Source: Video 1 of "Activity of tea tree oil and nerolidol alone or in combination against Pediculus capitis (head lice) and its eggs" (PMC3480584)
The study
The authors collect head lice (nymphs and adults) and louse eggs from the heads of school children in central Italy and test tea tree oil and nerolidol on them in vitro, alone and mixed in ratios 1:1 and 1:2. Lice are exposed to the product for 15 min, washed with water, placed on untreated filter paper and inspected by stereomicroscope at set times. A louse is scored dead only if neither limbs nor gut move, with or without stimulation by forceps.

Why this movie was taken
It documents how vital signs were checked in a treated louse. It shows one nymph, described as after 30 min of treatment at condition D4 (tea tree oil 0.5 % plus nerolidol 1 %). Single panel, stereomicroscope view, no fluorescent marker or stain described; colours appear natural. No clock or scale bar is visible in the frames supplied; frame interval and playback speed are not given. The patterned pale background is not identified.

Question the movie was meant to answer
Does the treated nymph show any external or internal sign of life, and if so, where in the body?

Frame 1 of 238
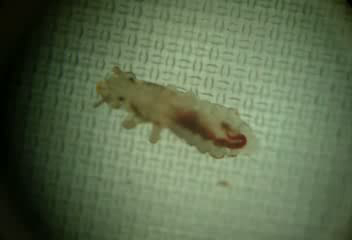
The subject is a head louse nymph, whose transparent cuticle lets its last blood meal outline the gut. Haemoglobin and its digestion products provide the contrast: the meal fills a broad, dark stretch of midgut, then a narrower tube that bends back on itself near the abdomen tip, probably the posterior midgut leading toward the hindgut. The head carries antennae and dark eyes, and stubby legs project from the thorax.

In a healthy louse, motor neurons in the fused thoracic ganglia drive the leg muscles for walking and gripping hair. The gut has its own sleeve of visceral muscle, which in insects can contract myogenically, with nerves and neuropeptides adjusting the rhythm, as proposed for the blowfly crop (PMC3841069). Gut movement can therefore outlast limb movement when a toxicant silences the nervous system. Tea tree oil inhibits acetylcholinesterase in vitro, although in a nematode test its main terpene alone did not (PMC4055599), and nerolidol may disturb membranes. How either acts here is not shown.

The test asks whether limbs or gut still move after treatment. At this moment the body is intact, and the meal remains contained in the gut, with no obvious leakage into the body cavity. One still image cannot distinguish paralysis from death; the blood-filled gut is the best place to watch for peristalsis.

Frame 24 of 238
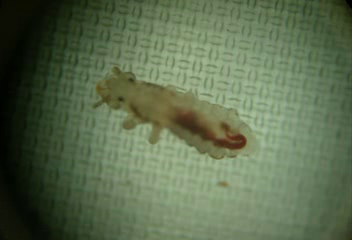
The nymph produces no visible limb or antennal movement over this interval: the legs and antennae hold the same pose and the body does not shift on its support. Its motor system is therefore generating no walking or gripping movement large enough to see. That fits knockdown of the nervous system or failure of the muscles themselves, but an untreated louse can also rest briefly, and no forceps touch has yet tested its reflexes.

The gut gives no clear sign of life either. The blood-filled loop near the abdomen tip keeps its course and width, with no travelling constriction. The front of the midgut meal looks slightly different in shading, but the picture also sharpens, so I would not call this a contraction. Insect visceral muscle can contract intermittently, with pauses between waves, so a short quiet spell does not establish death. The meal also remains confined, suggesting that the gut wall is still holding.

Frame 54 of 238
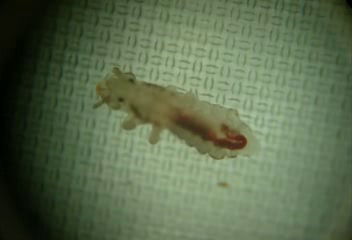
The nymph's gut is moving while its limbs stay still, the first good sign of life in this movie. Over the second half of the interval, the broad front of the midgut meal slims into a longer, more even band, its bulge toward the back flattening as a fainter margin spreads toward the thorax. The front stretch loses about an eighth of its darkness, while the rear midgut and the loop near the abdomen tip darken by a smaller total amount, and the clear gap inside the loop narrows slightly. The legs, antennae and abdominal outline hold their positions, so a shift of the whole body does not explain this.

Circular and longitudinal muscle around the front midgut is probably squeezing part of the meal slowly tailward, into the rear midgut and loop. The direction is inferred from where the gut pales and darkens, since the meal itself cannot be tracked and a deeper-lying tube would also look paler. Passive settling could contribute to this single, one-way change. Surviving visceral activity beside motionless limbs suggests knockdown rather than death, so this louse would not meet the study's criterion for dead.

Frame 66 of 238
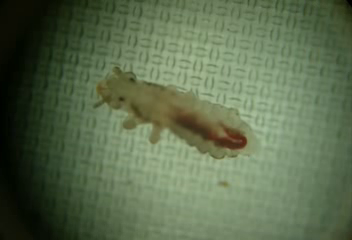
The gut keeps working, and the activity is now clearest in the recurved limb of the loop near the abdomen tip. At first this limb ends in a dark, kinked knob of meal. The knob then progressively loses its hooked outline, and the limb becomes a smoother taper pointing back along the midgut. Farther forward, the meal changes less: its front margin grows more diffuse and its shading becomes less even.

Visceral muscle is probably shortening or relaxing along the loop, straightening the tube and spreading its contents. The tube could also be rotating or moving deeper, so I cannot say which way the meal travels, and there is no clear ring of constriction passing along it. The legs, antennae and scalloped abdominal margin hold still, which argues against body-wall movement pushing the gut around. This second change of shape strengthens the case for surviving gut motility, whether or not the nervous system still drives it.

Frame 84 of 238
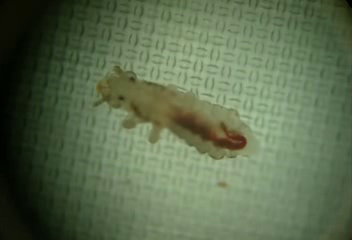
The gut now reverses its last change of shape, which is better evidence of life than movement in one direction. The recurved limb of the loop, a smooth taper at the last note, progressively narrows and darkens, then stands more steeply away from the midgut and ends again in a dark, hooked tip. Settling blood would not be expected to return a tube toward an earlier form, so this weakens the passive explanation. Visceral muscle is probably contracting and relaxing in alternation, bending the tube and gathering meal toward its end. Rotation of the limb could contribute to the apparent narrowing, but would itself need a driving force.

The broad midgut changes much less, so the activity looks local rather than a wave along the whole gut. The head, antennae and legs keep their pose. Motor output thus remains absent while the gut cycles, consistent with a myogenic rhythm, though residual nervous input cannot be excluded.

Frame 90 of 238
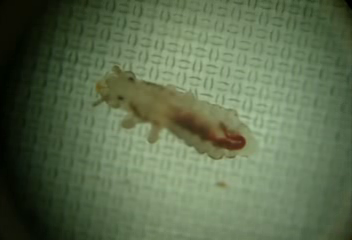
The gut holds its bent shape over this short interval, with the recurved limb still standing away from the midgut and ending in its dark tip. The pale line inside the loop keeps its length and contrast, and the midgut meal keeps its darkness, so there is no sign of a new contraction. Visceral muscle is probably between movements or holding tone. Insect gut often works in bouts, so this pause does not weaken the earlier evidence of motility.

The nymph's motor system remains silent. The antennae, mouthpart region and legs keep the same pose, and the slight displacement of the whole louse is shared by its support, so it is not locomotion. Without a touch from forceps, this stillness cannot show whether sensory-to-motor reflexes have failed or the limbs are simply not being driven.

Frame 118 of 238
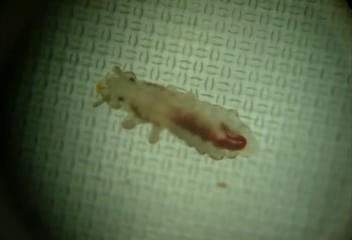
The nymph's gut shows only a small adjustment, confined to the loop near the abdomen tip. The pale line between the loop's two limbs becomes a little longer and clearer, and the dark tip of the recurved limb looks broader and less sharply hooked. Visceral muscle there is probably easing its squeeze, letting the limbs separate and the meal at the tip spread. A slight roll of the tube or a focus change could give much the same look, so on its own this is weak evidence. It does fit the back-and-forth bending seen earlier. The broad midgut meal keeps its outline, so no wave of peristalsis runs along the gut.

The head, antennae and legs hold their pose throughout, so the motor system still produces no visible output. This lengthening stillness makes ordinary rest less likely, but only a touch could test for surviving reflexes.

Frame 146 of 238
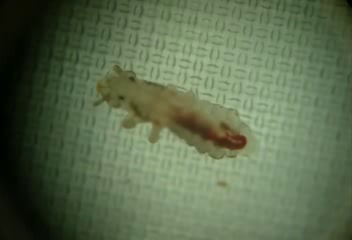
The nymph's gut moves in two neighbouring places: the loop near the abdomen tip and the rear midgut just ahead of it. The recurved limb first stands out more steeply, with a clear gap beside it and meal traceable almost to its dark tip. By the end the limb looks more pinched between its red base and its tip. Over the second half of the interval the rear midgut darkens by about a tenth and turns redder, nearer the colour of blood in the loop, while the front midgut stays unchanged.

Visceral muscle is probably bending and then pinching the loop, and the rear midgut is probably filling. The front loses nothing visible, so the added blood may come from the loop, but the tube could also be thickening toward the viewer or rolling, and no travelling constriction shows a direction of flow.

The legs, antennae and abdominal margin stay fixed, so the nymph's sign of life remains internal. That separation fits gut muscle outlasting motor output to the limbs, but does not identify what the treatment blocked.

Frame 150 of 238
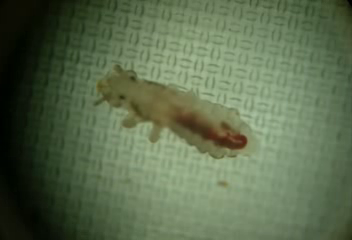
The nymph's gut holds its shape over these few frames. The loop near the abdomen tip keeps the same bend, with its short pale line and pinched recurved limb unchanged beyond frame-to-frame flicker, and the midgut meal keeps its outline. Visceral muscle is probably between movements or holding the tube under steady tone. Because the earlier bending developed over longer stretches, so brief a pause says little about whether the gut is failing.

The motor system also stays silent: the antennae and legs keep their pose, and the louse's tiny displacement is shared by its support. The meal remains confined to the gut, so the gut wall still shows no obvious leak. The evidence for life therefore still rests on the earlier reversals in the loop.

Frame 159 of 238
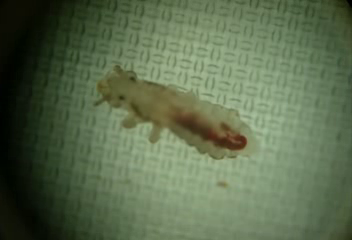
The nymph's gut stays nearly still, with at most a slight adjustment in the loop near the abdomen tip. The recurved limb looks a little slimmer by the end, and its dark tip runs more continuously into the red part, as if visceral muscle were easing the pinch seen earlier. This change is close to frame-to-frame flicker, so I would not count it as another contraction. The main midgut meal keeps its outline and no constriction travels along it. The gut muscle is probably still in a pause or holding tone, which is compatible with intermittent activity but adds no new proof of life.

The legs and antennae remain fixed, so the motor system still shows no spontaneous output. The quiet gut also shows that a brief look could miss the surviving visceral activity, which is why a treated louse needs repeated inspection and stimulation before it is scored dead.

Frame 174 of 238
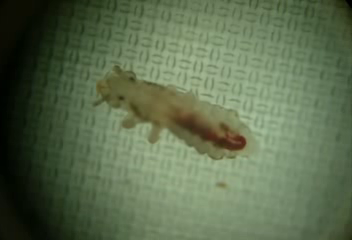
The nymph's gut stays close to rest, with at most a slight shift in the recurved limb of the loop. By the end its dark tip seems to stand a little more steeply from the midgut, and the pale line between the limbs persists, so the loop is neither closing nor unfolding. Visceral muscle is probably holding a low tone or making a very weak bend. The change is barely above frame-to-frame flicker, so I would not count it as a new contraction. The midgut meal keeps its course, and its slightly duller rear part is not enough to show that blood has moved.

The legs and antennae still show no spontaneous movement. The quiet stretch from the last notes thus continues, which could be a long pause between bouts or a waning of gut activity as the treatment takes effect. Only renewed movement, or its absence over longer watching, could separate these.

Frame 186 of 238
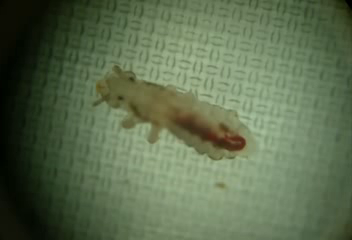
The nymph's gut makes at most a small movement in the loop near the abdomen tip, after the quiet stretch of the last notes. The pale line between the loop's two limbs becomes slightly longer and clearer, while the dark tip of the recurved limb stays set apart from its red base. Visceral muscle is probably easing the limbs apart a little, with the pinch below the tip held. The front midgut meal also pales by a few per cent, too little to call a contraction. These changes are modest, and a slight roll or focus shift could produce part of them, so they only weakly favour a pause between bouts over a failing gut.

The main midgut meal keeps its outline, so no propulsive wave is evident. The antennae and legs hold their pose, leaving the motor system without visible spontaneous output.

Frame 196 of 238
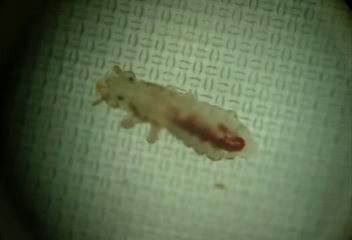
The nymph's gut becomes active again, and this time the movement is in the front of the midgut. The broad, dark front of the meal slims into a more uneven band, with a redder patch left at its forward end, and the front stretch loses about a twentieth of its darkness. Muscle around the front midgut is probably squeezing meal out of this stretch or pressing it deeper. In the first clear movement of this movie the same front slimmed while the rear gut darkened. Here the rear midgut and loop gain almost nothing visible, so tailward flow is only a guess, and no travelling constriction shows a direction.

The loop keeps its form: the pale line between its limbs dims slightly but remains open along its length, and the recurved limb holds its bend. The two regions are thus not visibly moving together.

The renewed front movement supports a pause between bouts over a failing gut during the recent quiet stretch. The legs and antennae remain still, so the visible sign of life is still only internal.

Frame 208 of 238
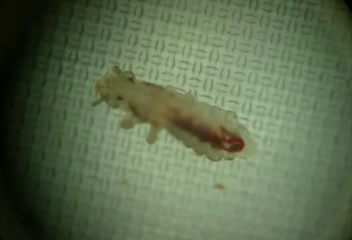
The nymph's gut forms a constriction of the tube itself, at the base of the loop. Midway through the interval a pale notch opens within a couple of frames in the limb that joins the midgut to the loop, almost cutting through a column of blood that had been continuous there. So fast and local a break, beneath a steady body wall, is probably a band of circular muscle closing and pushing blood aside. The notch stays open and reaches the pale line between the two limbs.

Right after this, red meal appears along the recurved limb beyond the pinch below its dark tip, until a slender strand reaches the tip and runs beside the browner material there. The squeeze has probably pushed some blood around the bend and along this limb, toward its tip. Rotation of the tube could also bring a hidden red stretch into view, so that flow remains unproven.

The front of the midgut slims a little further and then holds. The legs, antennae and abdominal margin stay still, so body-wall movement does not explain the new notch.

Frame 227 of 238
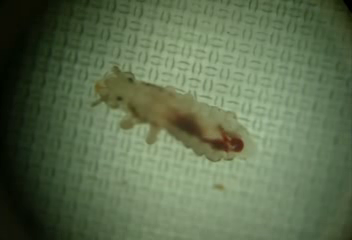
The nymph's midgut now carries a travelling constriction, the clearest gut movement so far, and it runs toward the head. The narrowing just ahead of the loop, next to the notch of the last note, moves forward along the rear midgut by about a tenth of the body length. It deepens as it goes until only a thread of meal remains, while the stretch it has just left widens again behind it. The rear midgut loses nearly half its darkness, and the front meal gathers into a shorter, broader pocket that darkens by about a fifth.

A ring of contracting circular muscle is probably passing from the loop base toward the front, sweeping blood ahead of it: a wave of peristalsis in reverse. The front pocket accounts for only about half of the darkness lost behind it, so the rest may be hidden in its depth. In a kissing bug, the midgut waves counted after feeding run from front to rear (PMC4405368); whether a headward wave is normal in lice or a result of treatment cannot be told here.

This restores the broad front and narrow rear seen at the start, so settling is an unlikely cause. Returning meal to the front would mix it rather than empty it. The legs and antennae stay still, so the nymph is alive by the gut criterion despite showing no spontaneous limb movement.

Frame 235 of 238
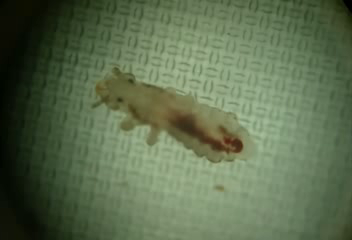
The nymph's midgut releases the strong constriction of the last note, and its two pockets of meal rejoin. The narrowing stops advancing, and the thread-like waist thickens, most strongly beside the front pocket, until a fairly even band runs back to the loop. Circular muscle around the waist is probably relaxing. The front pocket keeps its breadth and darkness, whereas the loop pales by more than a tenth, by about as much as the rear midgut gains. The returning blood therefore probably comes forward from the loop rather than back from the front pocket, though the meal itself cannot be tracked.

The loop is squeezed at the same time. The pale notch across its midgut-side limb sharpens, leaving the bend as a rounded, nearly separate pocket, and late in the interval the red strand in the recurved limb breaks, leaving the dark tip apart from its red base. Muscle there is probably pinching both limbs as the midgut waist opens, but one cycle cannot show coordination.

The legs and antennae remain still. Tightening followed by release shows that the gut muscle can still cycle, rather than being locked in a terminal contracture.

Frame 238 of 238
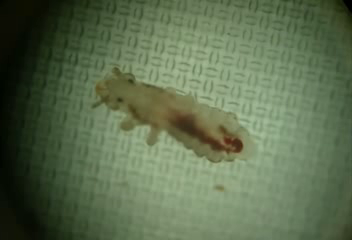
The nymph's gut nearly holds its shape over these last few frames. The reopened midgut band still runs unbroken from the front pocket back to the loop, and the dark tip of the recurved limb stays separate from its red base. The gap between that tip and the base may be slightly clearer, as if visceral muscle were still pinching there, but the difference is too close to flicker to count as another contraction. The interval is also too short to show whether the midgut would tighten again.

The antennae and legs remain fixed, so the movie ends with life visible only inside the abdomen, in the midgut and its posterior loop. The earlier cycles of narrowing and reopening mean this nymph was not dead by the study's criterion. Gut muscle has probably outlasted motor output to the limbs, but the movie shows neither which step the treatment blocked nor whether the louse would recover or die later.

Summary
The nymph's transparent cuticle lets its blood meal reveal the gut. Circular and longitudinal visceral muscle probably moves this meal, and in insects such muscle can contract myogenically, with nerves adjusting the rhythm. Skeletal muscles of the legs need motor neurons.

Between about frames 36 and 54 the front midgut slimmed while the rear midgut and loop darkened, a probable slow tailward shift. The loop's recurved limb then straightened (to 66) and bent again (to 84). Smaller adjustments followed, with the rear midgut darkening by 146, then a mostly quiet stretch to about 186. The front slimmed again by 199. A notch opened at the loop base at about 204, and a constriction ran headward through the rear midgut until about 226, as the front pocket refilled. The waist reopened by 235 while the loop paled. Meal thus probably moved both ways, which suggests mixing; net propulsion was never shown. Antennae and legs stayed still, and no leak from the gut was obvious.

Playback speed is not given. At ordinary video rate the clip would last about 8 s and the headward wave under 1 s, but no clock confirms this.

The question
Yes, the nymph shows an internal sign of life: its gut moves in the midgut and in the posterior loop near the abdomen tip. The best evidence is the headward constriction and its release (204–235), then the loop's bending and reversal (54–84). Head, legs and body outline stay fixed relative to one another while the gut changes, and the louse's small drift and turn are largely shared by its support, which argues against whole-body movement. A travelling, reversing constriction argues against settling.

No external sign appears: visible legs and antennae hold their pose from frame 1 to 238. The movie answers clearly for gut movement, but only partly for external signs, because no forceps touch tests reflexes. By the study's criterion the nymph is not dead. Another lice assay counted lice with only gut movement as dead (PMC2800103), so the criterion decides the score. Whether this nymph would recover is not shown.

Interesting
1. The gut moved while the limbs did not. Visceral muscle may resist the treatment, or may simply need less nervous drive. The dissociation is fairly certain, its cause is not. Recording motor nerves and leg muscle, and treating isolated guts, would separate nerve block from muscle failure.

2. The strongest contraction ran toward the head, whereas the earlier front slimming probably sent meal slowly tailward. Waves counted in a fed kissing bug's midgut run front to rear (PMC4405368). Headward waves may be normal mixing in lice, or disordered activity caused by the treatment. The direction is fairly certain, its meaning is not, with one wave seen. Timed, longer films of treated and untreated nymphs, tracking gut width along the whole tube, could test this.

3. Quiet and active stretches alternated, and the strongest constriction came late. This could be normal bout behaviour, or irregular contraction caused by the treatment. The late increase is moderately certain, its meaning is unknown. Following untreated, vehicle-treated and treated nymphs to recovery or death would show which, and how long observers must watch before scoring death.

